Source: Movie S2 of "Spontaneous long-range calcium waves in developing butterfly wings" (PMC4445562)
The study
The authors image calcium in the living hindwing of early pupae of the blue pansy butterfly, Junonia orithya, and ask whether calcium signalling could take part in the development of wing scales and colour patterns. Other experiments in the study use needle damage or injected chemicals.

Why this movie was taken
It is part of the basic description of an intact wing, with no damage or drug. It shows the basal region, around the prospective discal spot (not marked in the frames). The exposed hindwing was loaded with a calcium dye (Fluo-4 AM or Fluo-8 AM; which one is not stated), brighter when calcium inside cells rises. Single-panel confocal view in pseudocolour, from dark blue (low) to red (high), colour bar at right. The printed clock runs from 0 to almost 60 min, about 11 s per frame. Scale bar 400 µm. The authors note that the dye may bleach gradually and load unevenly.

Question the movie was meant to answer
Does the calcium signal in the undamaged wing tissue change over an hour, and if so, where and how?

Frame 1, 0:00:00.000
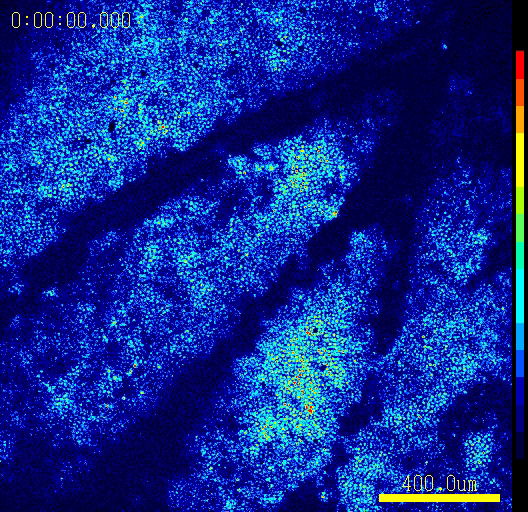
The pupal hindwing is a living epithelial sheet, folded into two layers, whose cells will make the adult's scales. In early butterfly pupae, some epithelial cells become scale and socket precursors while their neighbours remain ordinary epithelium. Veins divide the sheet into compartments and carry haemolymph, tracheae and nerves. In epithelia generally, cells keep cytosolic calcium low by pumping it out or into the endoplasmic reticulum. Release from that store, often through IP3 receptors, or entry across the plasma membrane raises it, and gap junctions can pass the signal to neighbours. With no wound or drug here, the recording asks whether this tissue generates calcium changes on its own.

At the start, the dye reports an uneven, patchy signal. It comes from closely packed points roughly 10 µm apart, consistent with individual cells, though their type cannot be identified. Groups of cells in two neighbouring compartments give the strongest signal, with a few cells near the top of the scale, while the long converging bands, probably veins, stay dark. The patches may be cell groups with higher calcium, but uneven dye loading or a wing surface curving out of focus could also produce them. Only change over time can show which patches are active signalling.

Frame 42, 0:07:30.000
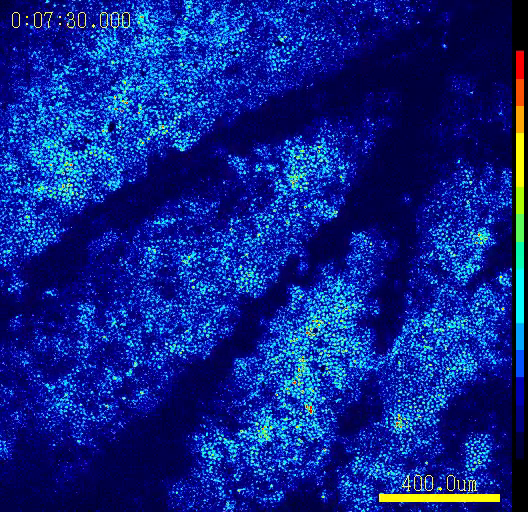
A wave of raised calcium is travelling through the undamaged epithelium. In the upper compartment the cells dim slightly at first. Those far from the vein junction then rise together at about 5 minutes, and the rise passes from neighbour to neighbour toward the junction, covering about 450 µm by 7:30 at roughly 170 µm per minute. In the lower compartment a narrow arc of cells rises around the rim of the strongest group between 5:00 and 6:45, spreading about 300 µm. Across the wing, a compact cluster roughly 60 µm wide rises by 3:50 and then partly falls back.

Because the rise is ordered in space, cells probably recruit their neighbours. Intercellular waves in fly wing discs need IP3-receptor store release and gap junctions (PMC4980486), so the same relay is a reasonable guess here. Each step is weak, a lift of 10–25% on the display scale, so the front is easier to follow over time than to see in one frame.

Bleaching could add to the fading of the two groups that started strongest, but neither it nor fixed loading can produce a moving rise. A focus shift is unlikely, because the cells and veins hold their places. A few cells stay high throughout and may simply hold more dye.

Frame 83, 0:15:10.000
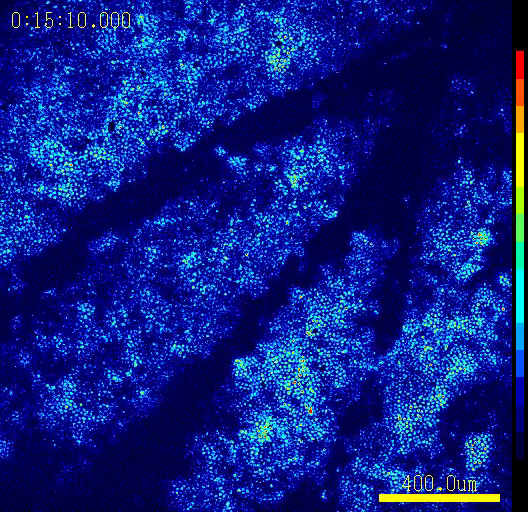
Calcium waves now complete their passage along two compartments. The upper-compartment wave keeps moving toward the vein junction and reaches its last cells by about 10:45, having covered roughly 0.9 mm in under 6 minutes. A compact cluster about 100 µm across is the end of that path and responds most, peaking near 12:30–13:30 and then beginning to ease. The broad group beside the vein, raised first, is already declining, so cells recover in the order in which they were recruited.

In the lowermost compartment a second wave starts at the end away from the junction at about 7:40 and sweeps some 700 µm toward the junction by 10:00, near 300 µm per minute. This field peaks near 11 minutes and then eases. In the lower compartment, cells bordering the vein rise from about 12 minutes, and that rise advances the opposite way, away from the junction, at only about 100 µm per minute. Direction and speed therefore differ between compartments, which suggests several starting sites rather than one source.

These speeds, about 2–5 µm per second, fall within the 1–10 µm per second reported for butterfly pupal wings (PMC11856899). A relay between coupled cells fits them, with pumping later restoring low calcium, but the dye cannot tell store release from calcium entry. Bleaching may add to the declines.

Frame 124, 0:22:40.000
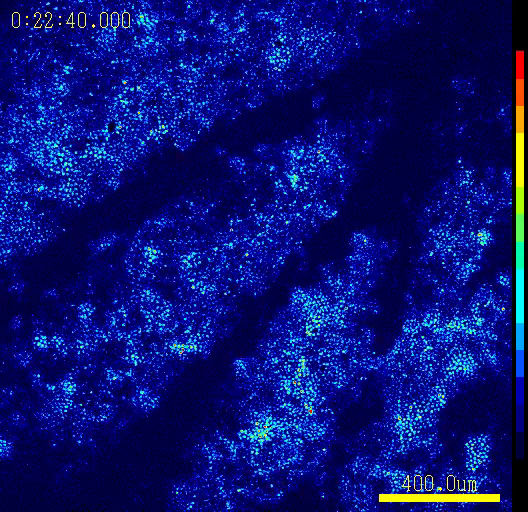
Calcium activity moves into the middle compartment while the earlier waves die away. In the lower compartment the slow front finishes its run away from the junction by about 16 minutes. In the middle compartment's far part, away from the junction, a field of cells some 350 µm across rises almost together between 15:20 and 16:40, peaks near 17:20 and falls.

Smaller clusters follow. Cells against the lower vein rise first, at about 18:25, and stay high to 22:00 or later; their neighbours farther from the junction follow over the next 2 minutes. A compact cluster roughly 50 µm across, nearer the upper vein, rises at about 19:00, peaks at 20:10 and begins to fall, together with an island of cells beside that vein. A tiny group farther along stands out by 22:40. Recruitment is therefore passed on over short distances around the lower-vein cluster, while the compact cluster lies apart and may have its own trigger.

Cells rise within a minute or so and take several minutes to recover, as expected if release or entry is brief and calcium removal is slow.

The broad upper group keeps fading, as do cells in the lower compartments. Recovery after the waves and bleaching probably both contribute, and the dye cannot separate them.

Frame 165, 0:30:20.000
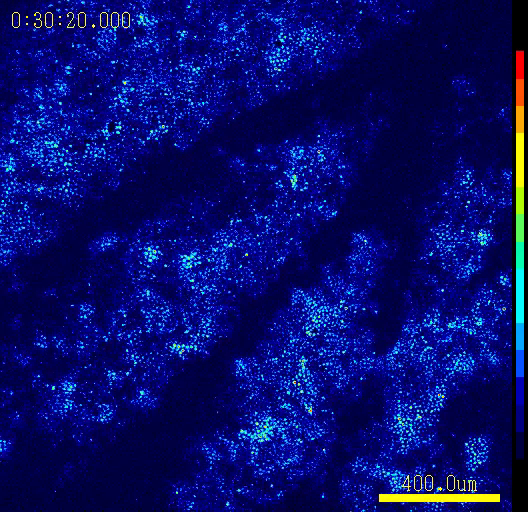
Calcium waves return to cells that fired earlier, so the tissue can be excited repeatedly. In the upper compartment a new front starts along the vein at about 23:00 and crosses the compartment away from it, covering some 340 µm by 24:30 at about 265 µm per minute. This runs across the first wave's path, so the tissue has no fixed direction. A separate group at the compartment's far end follows at 26:10–26:50. In the middle compartment's far part and in the lower compartment beside the vein, cells rise between 24:30 and 26:30.

Two clusters about 130 µm apart in the middle compartment also repeat. The one nearer the compartment's centre peaks near 25:50 and eases by 29:00, while the other keeps dimming until about 28:30. Then a front starts beside the upper vein at about 28:45, reaches the nearer cluster at 29:20 and the central one at 29:55, and arrives at cells near the lower vein by 30:20. Their recovery is thus part of a wave moving at some 200–300 µm per minute, not two isolated events.

Recovery cannot be bleaching. Stores may refill between releases, and a refractory period, as proposed for fly wing discs (PMC5317010), would explain why cells fall before firing again. Pulsed entry would look similar. The lower compartments keep dimming overall, which bleaching could explain.

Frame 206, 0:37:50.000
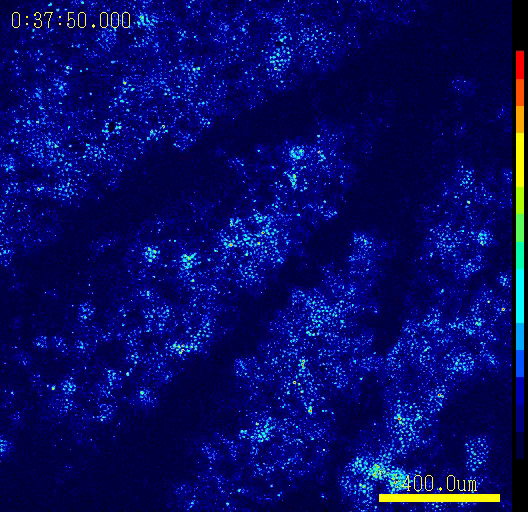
The middle-compartment wave slows almost to a stop as it reaches cells nearer the vein junction, and a faster one then follows. After passing the paired clusters it recruits the next group at about 30:30, cells some 50 µm on by 31:00, the next by 32:20 and the last by about 35:20. Its pace drops from over 200 to about 25 µm per minute. The cells it enters stay high for minutes, so about 200 µm of epithelium is raised together by 37:50. A failing relay fits this, with each cell taking longer to reach threshold; poor coupling or partly refractory cells could both cause it. Even the slow part matches the roughly 0.4 µm per second of slow waves in fly wing discs (PMC4980486).

The paired clusters fall by about 35:20 and rise again at 36:25–36:35, nearly together. From there a new front crosses about 400 µm of the compartment, away from the junction and toward the lower vein, in under a minute. One compartment therefore carries both slow and fast spread.

In the lowermost compartment a group of cells rises steeply between 36:35 and 37:20, as if a threshold for release or entry had been crossed.

In the upper compartment a field some 400 µm wide rises almost together at 30:10–31:00, and the far group follows near 33:30.

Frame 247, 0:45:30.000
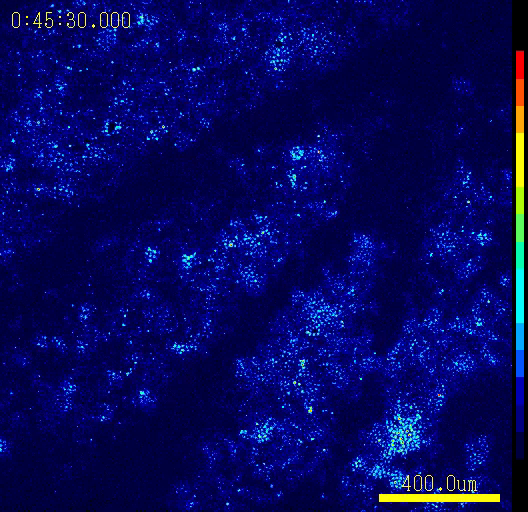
The middle compartment fires another calcium wave, and its cells are beginning to keep time. A rise starts near 41:45 between the central paired cluster and the lower vein. It spreads both ways, into the area recruited earlier by about 43:00 and out to the paired clusters and cells beyond by 43:20, at some 400 µm per minute. The central cluster peaks at 43:15, its partner about half a minute later. The recruited area, which had dimmed until 41:50, rises again with this wave. The central cluster has now peaked near 25:50, 31:45, 37:10 and 43:15, about 5.5–6 minutes apart, so it is approaching a rhythm. Its partner has shared the last three peaks. Being swept by the same waves is the simplest common influence.

Upper-compartment cells near the edge of view rise at about 41:00, and those nearer the vein at about 42 minutes. The edge cells lead while the middle compartment is still low, so a change in illumination cannot explain both.

In the lowermost compartment the group that rose at 37:20 stays high to about 40:30 and then falls. About 140 µm away, a second patch 100–140 µm across rises steeply between 44:10 and 45:10. That suggests a threshold, perhaps store release reinforcing itself. The first group may have triggered it, but no front is seen between them.

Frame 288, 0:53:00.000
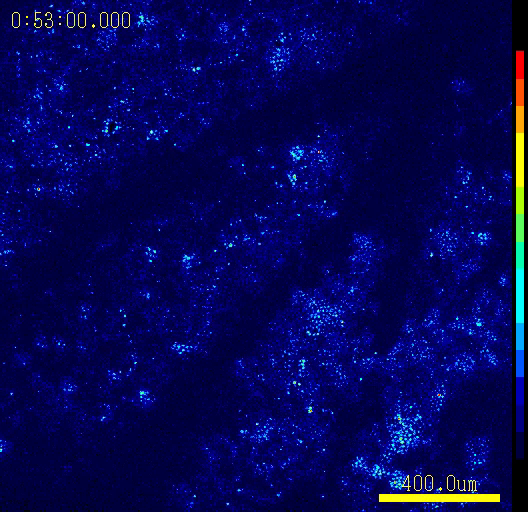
The middle compartment's calcium wave repeats on schedule and starts from much the same place. Cells between the central paired cluster and the lower vein rise at about 47:20. The rise spreads away from the junction and up to both paired clusters, covering roughly 300 µm by 48:10 at nearly 400 µm per minute. The pair peaks at 48:45–49:00, 5–6 minutes after the last high, and is dim by 51:50–53:00. A recurring origin and interval suggest a local pacemaker: cells whose stores refill, or whose threshold is reached, a little sooner than their neighbours'.

The area recruited earlier comes down in parts. Cells near its lower-vein side, briefly up at about 45:30, fall first, while the part about 120 µm away stays raised until about 50:30 and has dropped by 53:00. Local groups probably lose their release or entry at different times. Bleaching alone is unlikely, because a patch across the vein fades much less.

Elsewhere, upper-compartment cells near the edge of view rise at about 49:20 and lower-compartment cells beside the vein near 49:50. In the lowermost compartment the second group stays high to 46:50 and then declines slowly. As it does, the first group fires again, peaking at about 51:00. These neighbours have thus been active in turn, which fits exchange between them but does not prove it.

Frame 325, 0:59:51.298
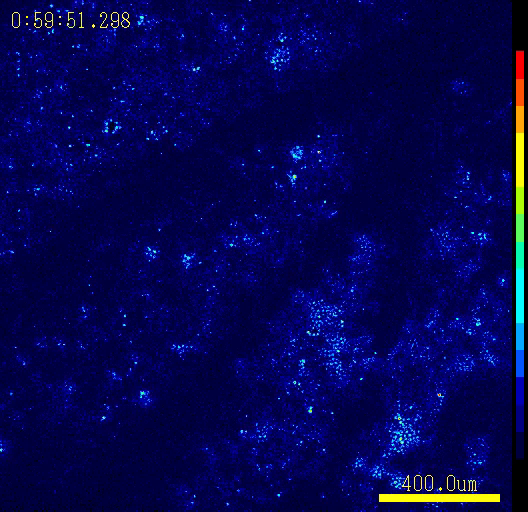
The middle compartment fires its wave again, from the same neighbourhood as before. Cells between the central paired cluster and the lower vein rise first, at about 53:00. The front then passes the central cluster at 53:25 and crosses the area recruited earlier by 53:55. It covers about 430 µm at some 450 µm per minute, where the same cells had earlier taken minutes to recruit. Speed is therefore not a fixed property of these cells; how far they have recovered since last firing probably matters. They hold to about 55:20 and then decline to near their earlier level, the centre falling before the rim.

The central cluster peaks at 54:10, keeping its interval of 5–6 minutes. Its partner misses this wave but rises at 58:30, when the central cluster brightens only weakly. The pair is thus loosely coupled, and a cluster can skip a cycle.

Across the lower vein, cells beside a steadily raised group rise by 58:50 and begin to ease by 59:51. No front is seen to cross the vein to reach them.

Over the hour, then, this undamaged wing makes repeated calcium waves within its compartments, against a slow dimming that may be largely bleaching. The movie does not reveal what starts them or whether they influence scale or pattern development.

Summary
The pupal hindwing epithelium generates calcium waves without wounding or drugs. Cells probably admit calcium or release it from stores, pass the signal to coupled neighbours and then pump it away, but the dye shows only the resulting level. At 0:00 the signal is broad and patchy. From about 5 to 11 minutes a wave runs some 0.9 mm along the upper compartment toward the vein junction; another sweeps the lowermost compartment at 7:40–10:00, and a slower one moves the opposite way in the lower compartment at 12–16 minutes. New fronts cross the upper compartment at 23:00–24:30 and the middle compartment from 28:45, the latter slowing almost to a stop by 35:20. From about 42 minutes, middle-compartment waves start repeatedly between the central paired cluster and the lower vein, near 41:45, 47:20 and 53:00. In the lowermost compartment two neighbouring groups rise steeply in turn, at about 37, 45 and 51 minutes. Cells rise within about a minute or two and recover over several. Most of the sheet dims over the hour, a loss that may be largely bleaching.

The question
Yes: calcium in this undamaged tissue changes over the hour, both as local rises and as waves spreading hundreds of micrometres within a compartment, recurring about every 4–8 minutes. The ordered onsets at 5:00–10:45, 23:00–24:30, 28:45–30:20 and 53:00–53:55 show the spread; bleaching cannot produce rises, and the image does not drift. Front speeds range from about 25 to 550 µm per minute, mostly within the 1–10 µm per second reported for butterfly pupal wings (PMC11856899). Fronts are clear inside compartments, but none is seen to cross a vein. Whether resting calcium falls across the tissue is unresolved, because bleaching would look the same. The unmarked discal spot prevents linking activity to pattern, and one wing cannot show how typical this is.

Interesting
1. Middle-compartment waves start three times from one neighbourhood about 100 µm across, near 41:45, 47:20 and 53:00, and the central cluster peaks every 5–6 minutes from 25:50 to 54:10. It may hold pacemaker cells. The interval resembles the 5–7 minutes reported around wounds in this wing (PMC11856899). I am fairly sure of the timing, less of the origin. Local uncaging or laser ablation at that site, with faster imaging, would test this.

2. Cells encircling a small dark gap in the upper compartment match their surroundings at 0:00 but are about 1.4 times as bright by 59:51, because they fade less. They might be responding to a dying or extruded cell, or retaining dye. I am fairly sure of the ring, unsure of its cause. Death and membrane markers with ratiometric calcium imaging could distinguish these.

3. The wave near the paired clusters slows from over 200 to about 25 µm per minute by 35:20, yet a later one crosses the same cells at about 450 µm per minute at 53:00–53:55. Refractory state or coupling may set the speed. Confidence is moderate, from one example each. Gap-junction or IP3-receptor blockers, and paired uncaging at varied intervals, could test this.

